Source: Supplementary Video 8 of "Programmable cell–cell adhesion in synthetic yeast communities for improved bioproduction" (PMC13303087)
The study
The authors build Saccharomyces cerevisiae strains (BY4741 background) lacking seven native flocculation and agglutination genes ("007Δ"), add back chosen adhesion genes, and test how adhesion and nutrient cross-feeding affect mixed cultures.

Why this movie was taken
It belongs to a set filming cocultures with or without FLO1, which encodes a flocculation protein that binds mannose on neighbouring cells' surfaces. This pair has no engineered cross-feeding auxotrophies. Cell 1 is 007Δ FLO1 sfGFP (green); cell 2 is 007Δ FLO1 mRuby2 (red); the colours only mark which strain a cell belongs to. Single panel. By the general methods, cultures in minimal medium were combined for 1 h, placed in a dish under a coverslip and filmed by confocal microscopy (20× objective) at 30 °C. The caption says 24 h; the methods give one image every 30 min over 36 h, so the exact frame timing is unsure. No clock or scale bar is visible in the supplied frames.

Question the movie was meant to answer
How are cells of the two FLO1-expressing strains arranged relative to each other, and how do their numbers and arrangement change over time, if at all?

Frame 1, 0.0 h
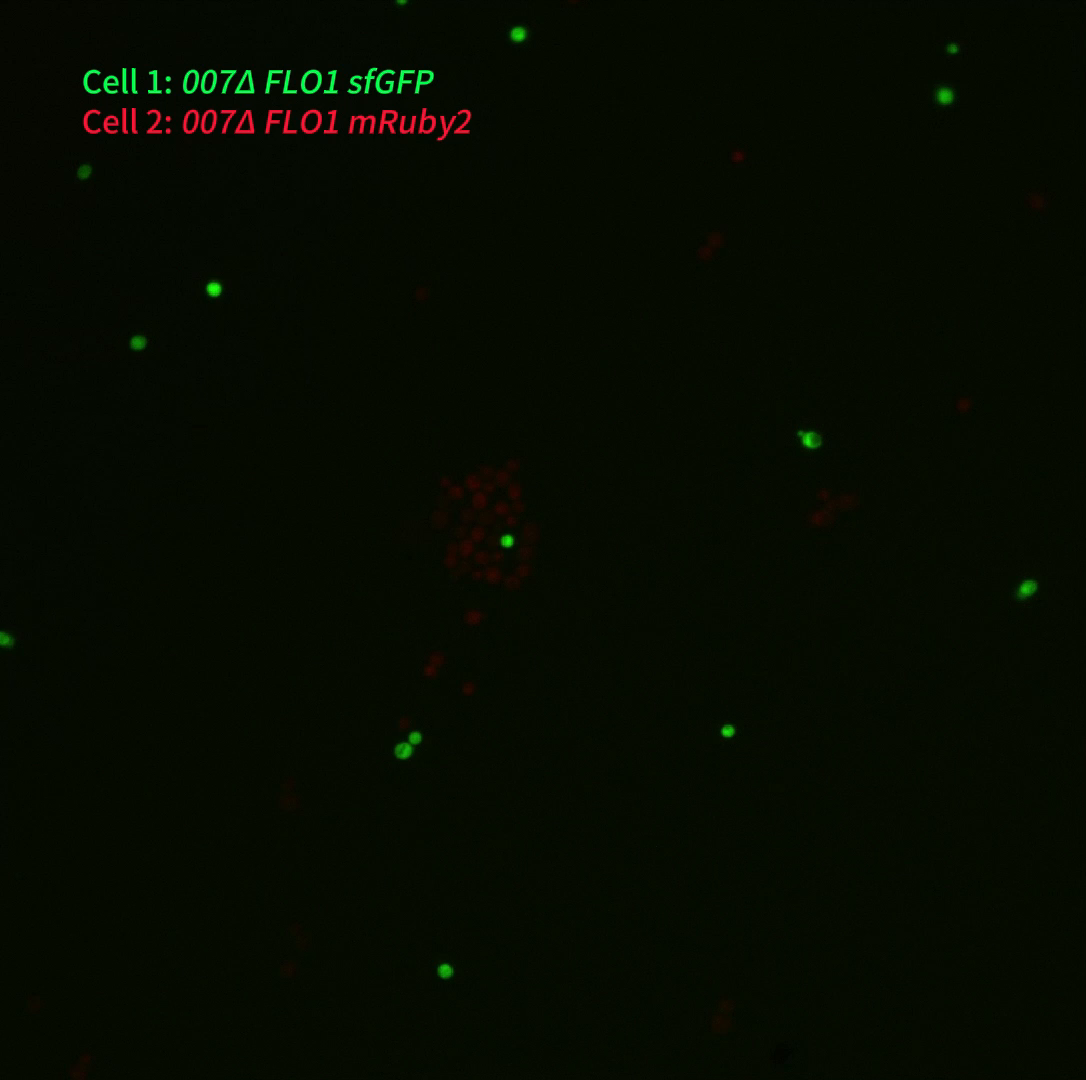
Both partners in this coculture are budding yeast that carry the same adhesin. Flo1 is a lectin anchored in the cell wall that, from other work, uses calcium to grip mannose chains on neighbouring walls. Each strain displays both lectin and mannan, so Flo1 should bind sfGFP and mRuby2 cells alike, whether same-strain or mixed. Neither strain depends on the other for a nutrient, so each should be able to bud and divide alone. The experiment therefore asks how adhesion and growth alone arrange the two strains. Yeast cannot swim, so new contacts need settling, drift or growth, while a daughter is born already touching its mother.

At the start the population is sparse and unevenly clustered. The mRuby2 strain forms one floc of roughly 40 cells plus scattered singles and small groups, whereas sfGFP cells are mostly solitary. Two cross-strain neighbourhoods exist already: one sfGFP cell lies within the floc, and one mRuby2 cell lies against an sfGFP pair below it. Both are consistent with Flo1 binding, though one image cannot separate adhesion from chance settling. The floc's near-single-strain makeup suggests it formed before mixing; another FLO1 coculture of this set starts with a well-mixed floc, so mixed flocs can form. One sfGFP cell bears a small bud-like projection and the pair is unequal in size, so some cells may already be dividing. The mRuby2 signal is dim, so that strain may be undercounted.

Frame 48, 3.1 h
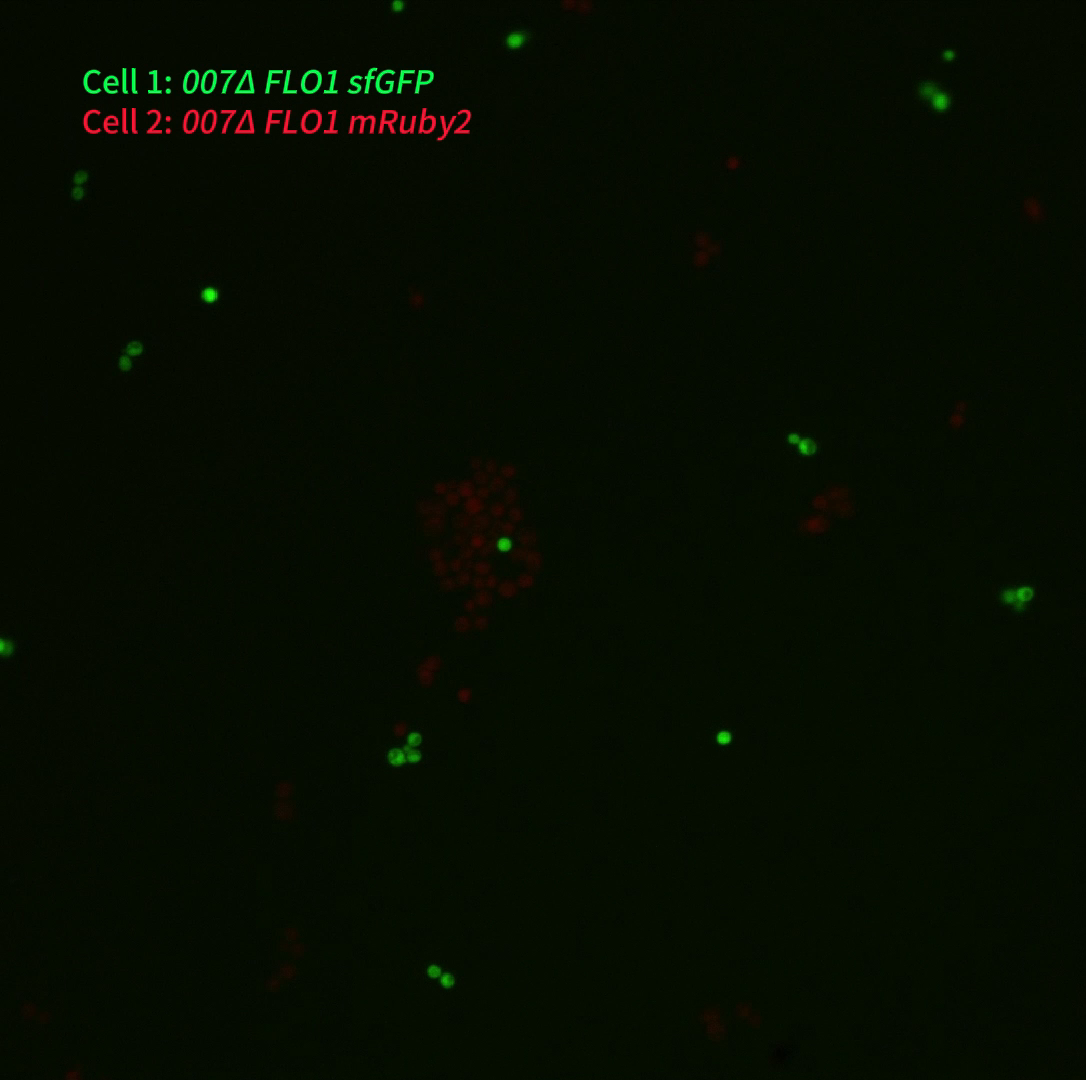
Both strains have resumed division, and growth is now shaping the arrangement more than new encounters are. For about the first hour the cells barely change, probably a lag after transfer. Buds then become clear on several sfGFP cells from about 1.6 h, and by 3.1 h many former singles are doublets and the earlier pair is a group of three or four. The projection seen at the start has enlarged, confirming it as a bud.

The mRuby2 floc gains cells and spreads at its edge. A lone cell below it becomes a pair, and new floc cells close the gap to that pair, so growth can join neighbouring groups. Daughters stay beside their mothers; Flo1 probably helps hold them, but still medium alone could do the same.

Division is uneven: several compact, bright sfGFP cells, including the one in the floc, remain single, perhaps because they are quiescent or damaged. The groups therefore enlarge mostly as single-strain families, with no clear new mixing.

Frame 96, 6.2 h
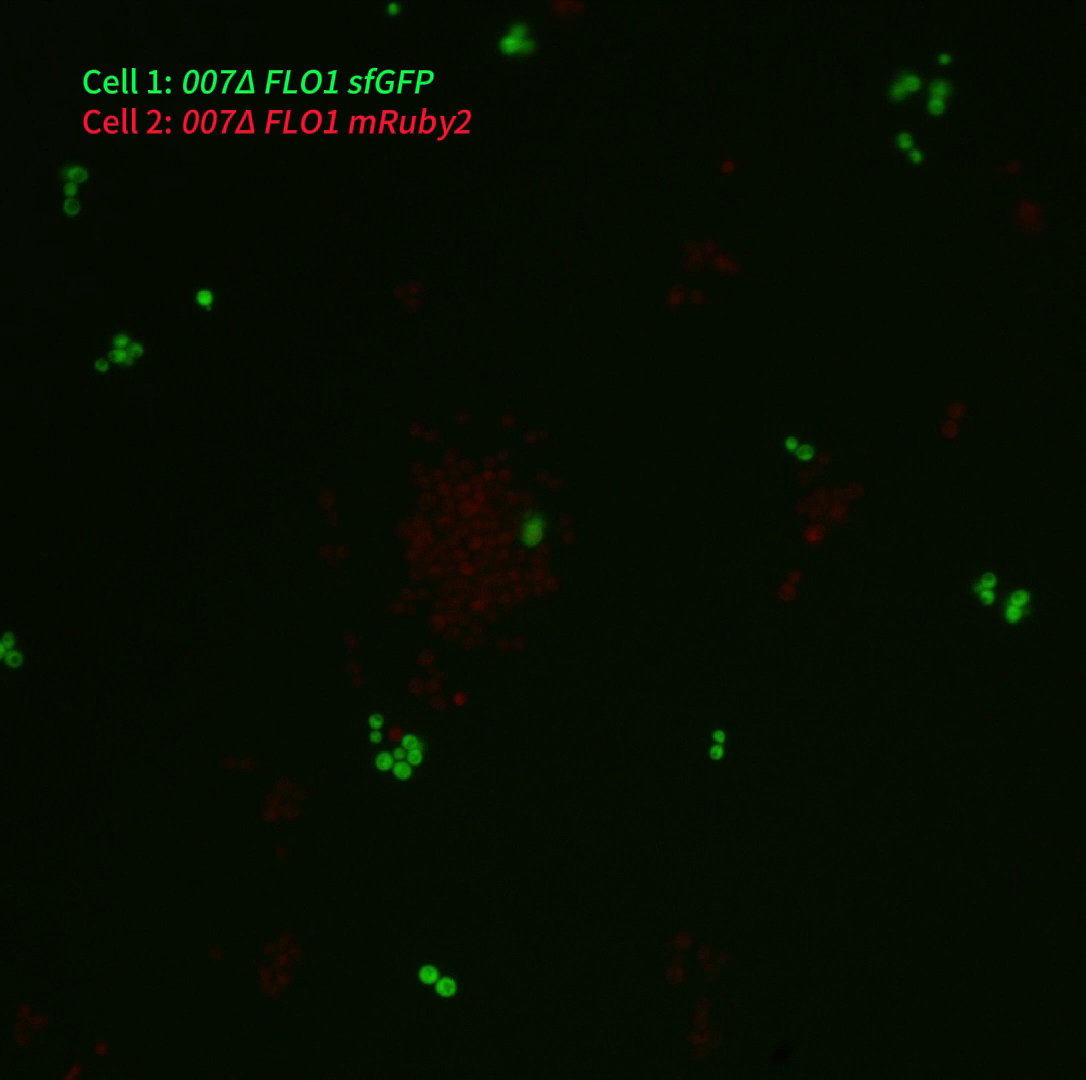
Growth is now accelerating in both strains, and the arrival of separate cells adds to what budding does in place. The mRuby2 floc becomes larger and more densely packed, as expected if daughters fill its gaps and push outward. Its sfGFP resident buds at about 4.6 h, is a pair by 5.2 h, and shifts toward the floc's edge, probably displaced by dividing neighbours. By 6.2 h that pair is a blurred spot, so it probably sits above the plane of the floc. An isolated sfGFP single buds at the same time, so at least these two compact, bright cells were delayed, not damaged as I suggested. Their signal dims as they bud, perhaps because growth dilutes stored sfGFP.

Small mRuby2 groups appear around the floc, and sfGFP pairs appear abruptly beside existing groups. One pair lands on the free side of the mRuby2 cell that has lain against an sfGFP family since the start, so that cell now has sfGFP cells on both sides. The newcomers are probably shed daughters or settling cells, so Flo1 does not retain every cell. Elsewhere, an expanding mRuby2 group closes in on an sfGFP doublet. Strains are becoming neighbours at the edges of families, but most groups remain single-strain.

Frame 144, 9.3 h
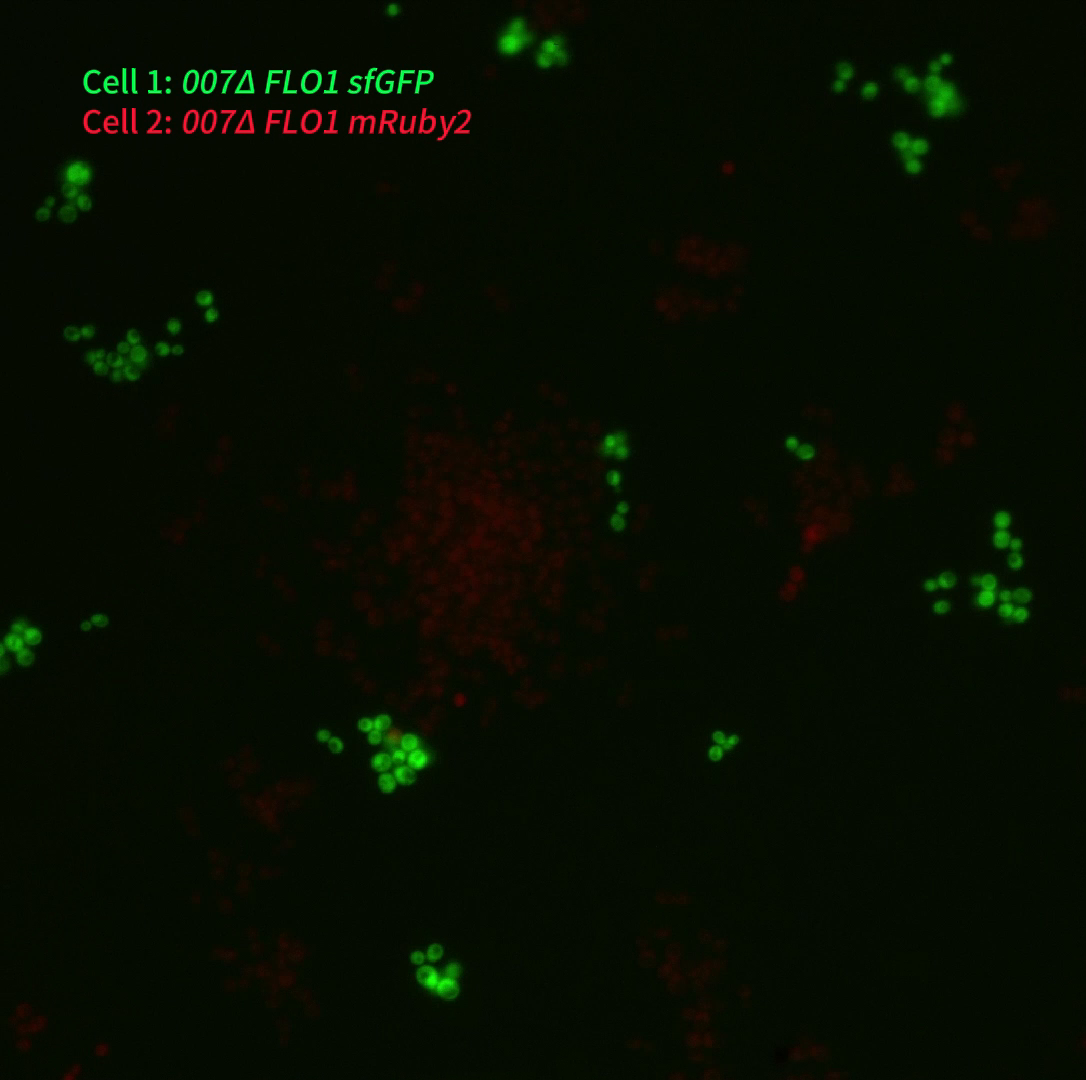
Division continues in both strains, but their families are spreading and shedding cells rather than merging into mixed flocs. The sfGFP pair in the mRuby2 floc stays near its edge until 7.2 h, then by 7.8 h is a sharply focused group of about four at the rim. By 9.3 h its family is strung out just outside the dense core. It was probably perched on the floc and slipped or was pushed off, which weakens my reading of it as cross-strain binding.

The floc's halo of small mRuby2 groups widens while its core blurs, perhaps because daughters pile up out of focus. New sfGFP pairs also appear near older families, so Flo1 is not holding every cell.

Closer mixing is local: sfGFP families enclose one mRuby2 cell below the floc, through growth plus the pair that settled on its other side. That mRuby2 cell and a nearby single have not divided since the start, yet each is now more than twice as bright as it was, while a typical mRuby2 cell is not. They are probably alive and still making mRuby2, with no division to dilute it. An sfGFP doublet beside mRuby2 neighbours also lags.

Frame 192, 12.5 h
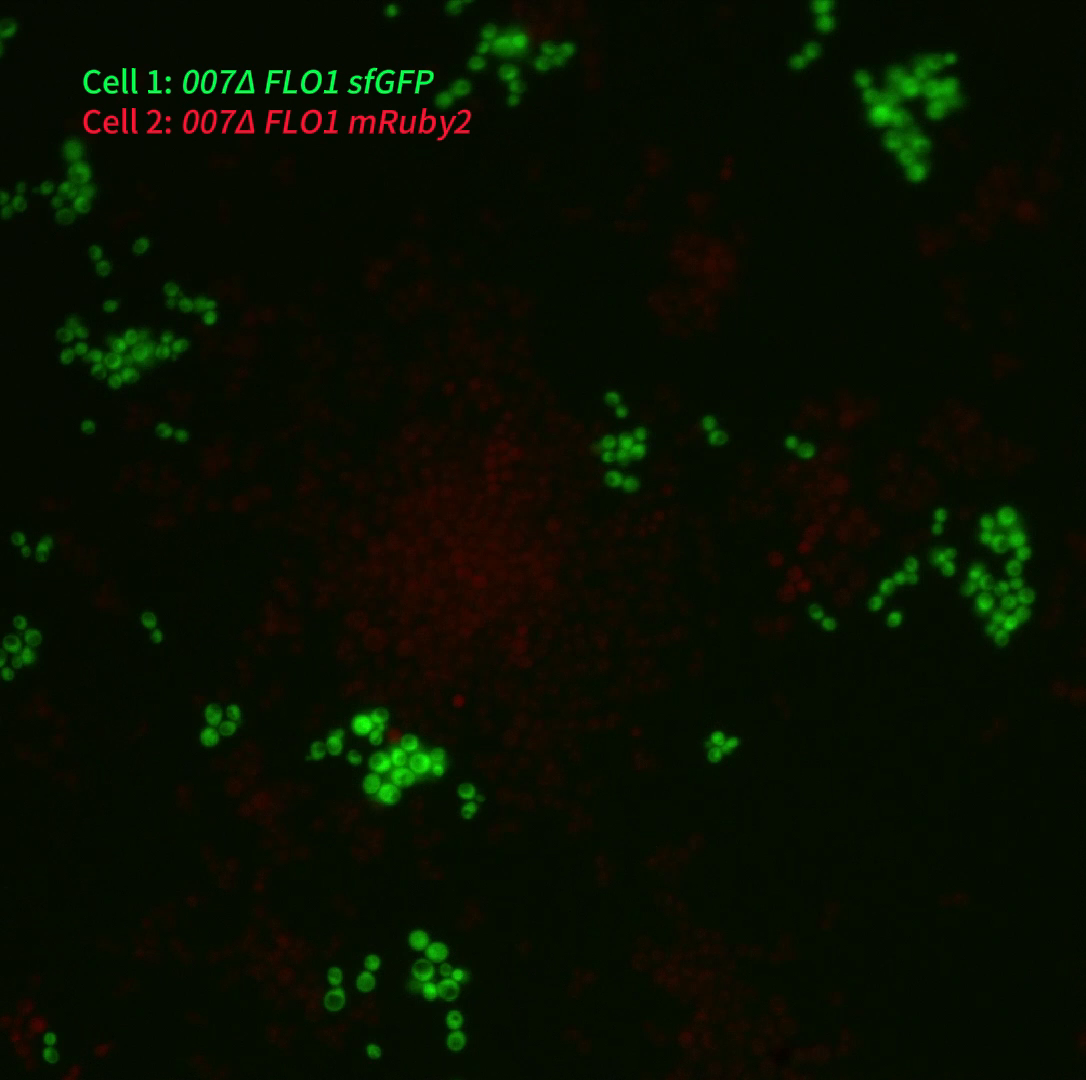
Division continues to outpace mixing: sfGFP cells roughly double by eye, some perhaps arriving from out of view. Growth now does two opposite things. In one sfGFP family three nearby groups fuse by about 11.4 h into one dense mass, where Flo1 probably helps bind newly touching walls. Other families shed cells, mostly pairs. Below the floc, loose sfGFP pairs and short chains shift between frames, and by 12.5 h four cells sit apart from their likely parent family. Flo1 grip there is evidently incomplete, perhaps from uneven expression or few wall contacts.

The mRuby2 floc broadens into a diffuse carpet and its halo reaches more sfGFP families. The strains therefore increasingly border each other, yet sfGFP cells do not visibly penetrate the core. The enclosed mRuby2 cell stays single while its sfGFP neighbours multiply, so that mixed contact has not expanded. The lagging sfGFP doublet and an isolated group of about four also add no cells, suggesting slow or arrested cycles despite dividing neighbours.

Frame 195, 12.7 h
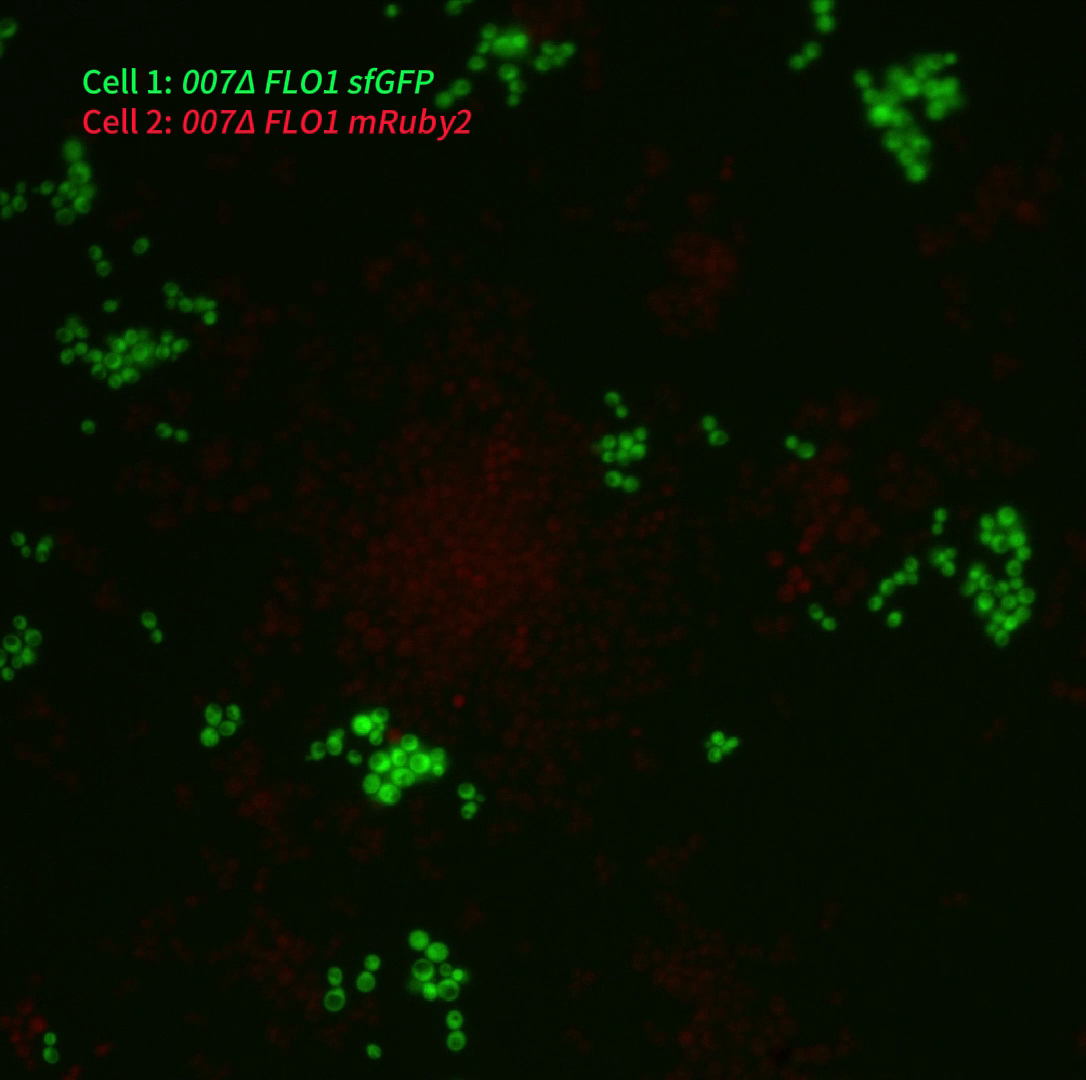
Neither strain visibly grows, divides or rearranges over this interval, because these frames repeat a single acquired image. Every sfGFP family keeps the same cells in the same places, including the loose pairs below the floc that shifted between earlier frames and the small bud on the group at the floc's lower edge. The mRuby2 carpet and the enclosed mRuby2 cell also stay put. New images arrive only about every 0.4 h on this clock, and none falls here.

The stillness therefore says nothing about arrest, and it does not show that Flo1 has tightened its grip. About ten minutes would in any case be short next to the cell cycle, since the area covered by sfGFP cells has been doubling about every 2.8 h since 3 h. The arrangement remains as before: mostly single-strain families that meet at their borders, with little mixing inside them.

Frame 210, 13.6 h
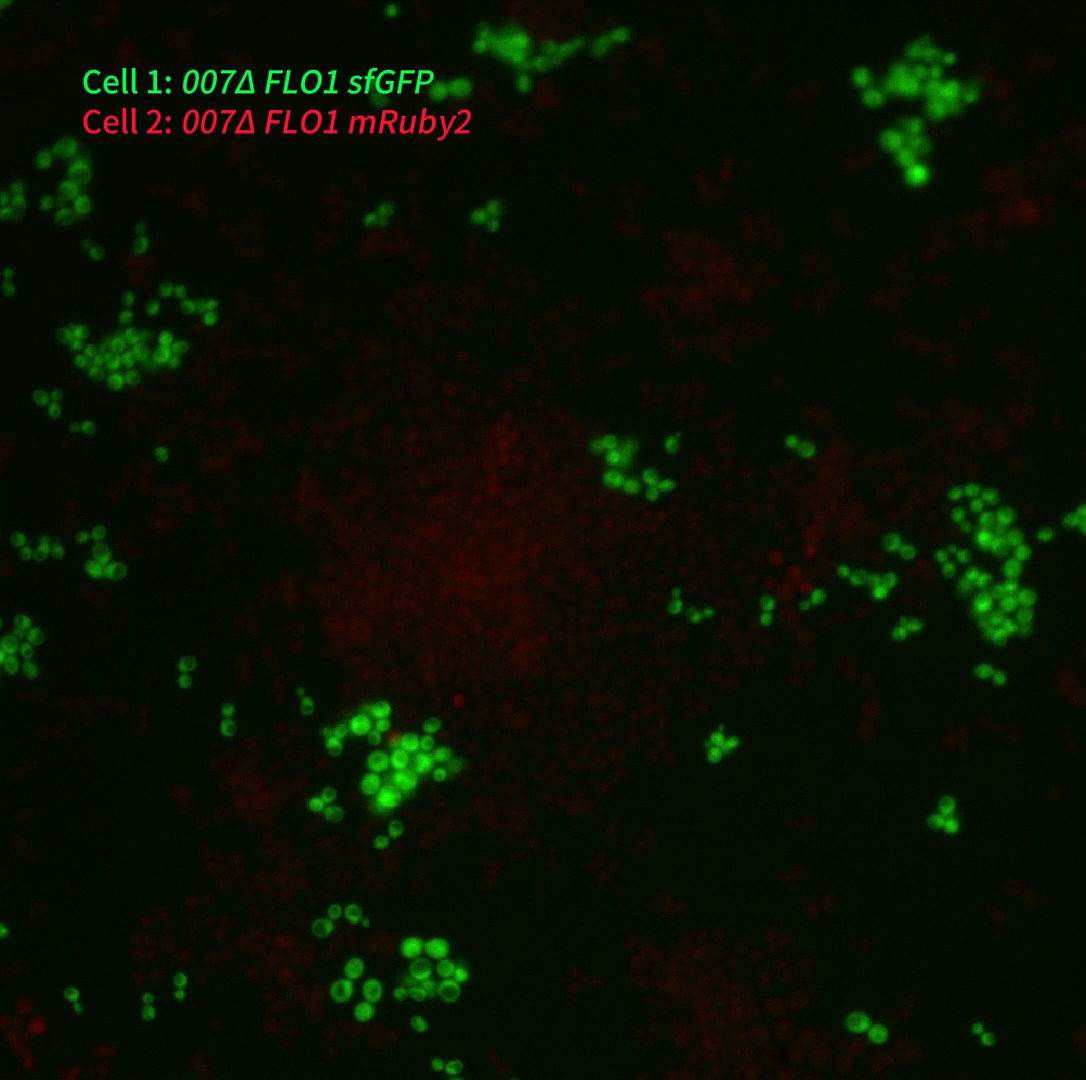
The sfGFP strain is dividing and dispersing at once. The family around the enclosed mRuby2 cell gains cells and closes tighter, yet that mRuby2 cell stays single. Around it, the four-cell group to its left buds, then leaves its place as pairs and a small cluster appear further out. It probably drifted or broke up, though the jumps are too large to trace each cell. The large family far above the floc also opens a gap through its middle. Flo1 therefore is not keeping even established groups intact; gentle flow or crowding could break weakly joined ones.

New sfGFP pairs and triplets reach previously empty ground and the mRuby2 carpet's flank, giving cross-strain contact by dispersal, though binding is unproven. The carpet itself spreads and evens out. The lagging doublet remains two cells, but the isolated group of four now seems to bear a bud, weakening my suggestion of arrest. Change arrives in steps between identical views, so the earlier pause was probably a repeated image.

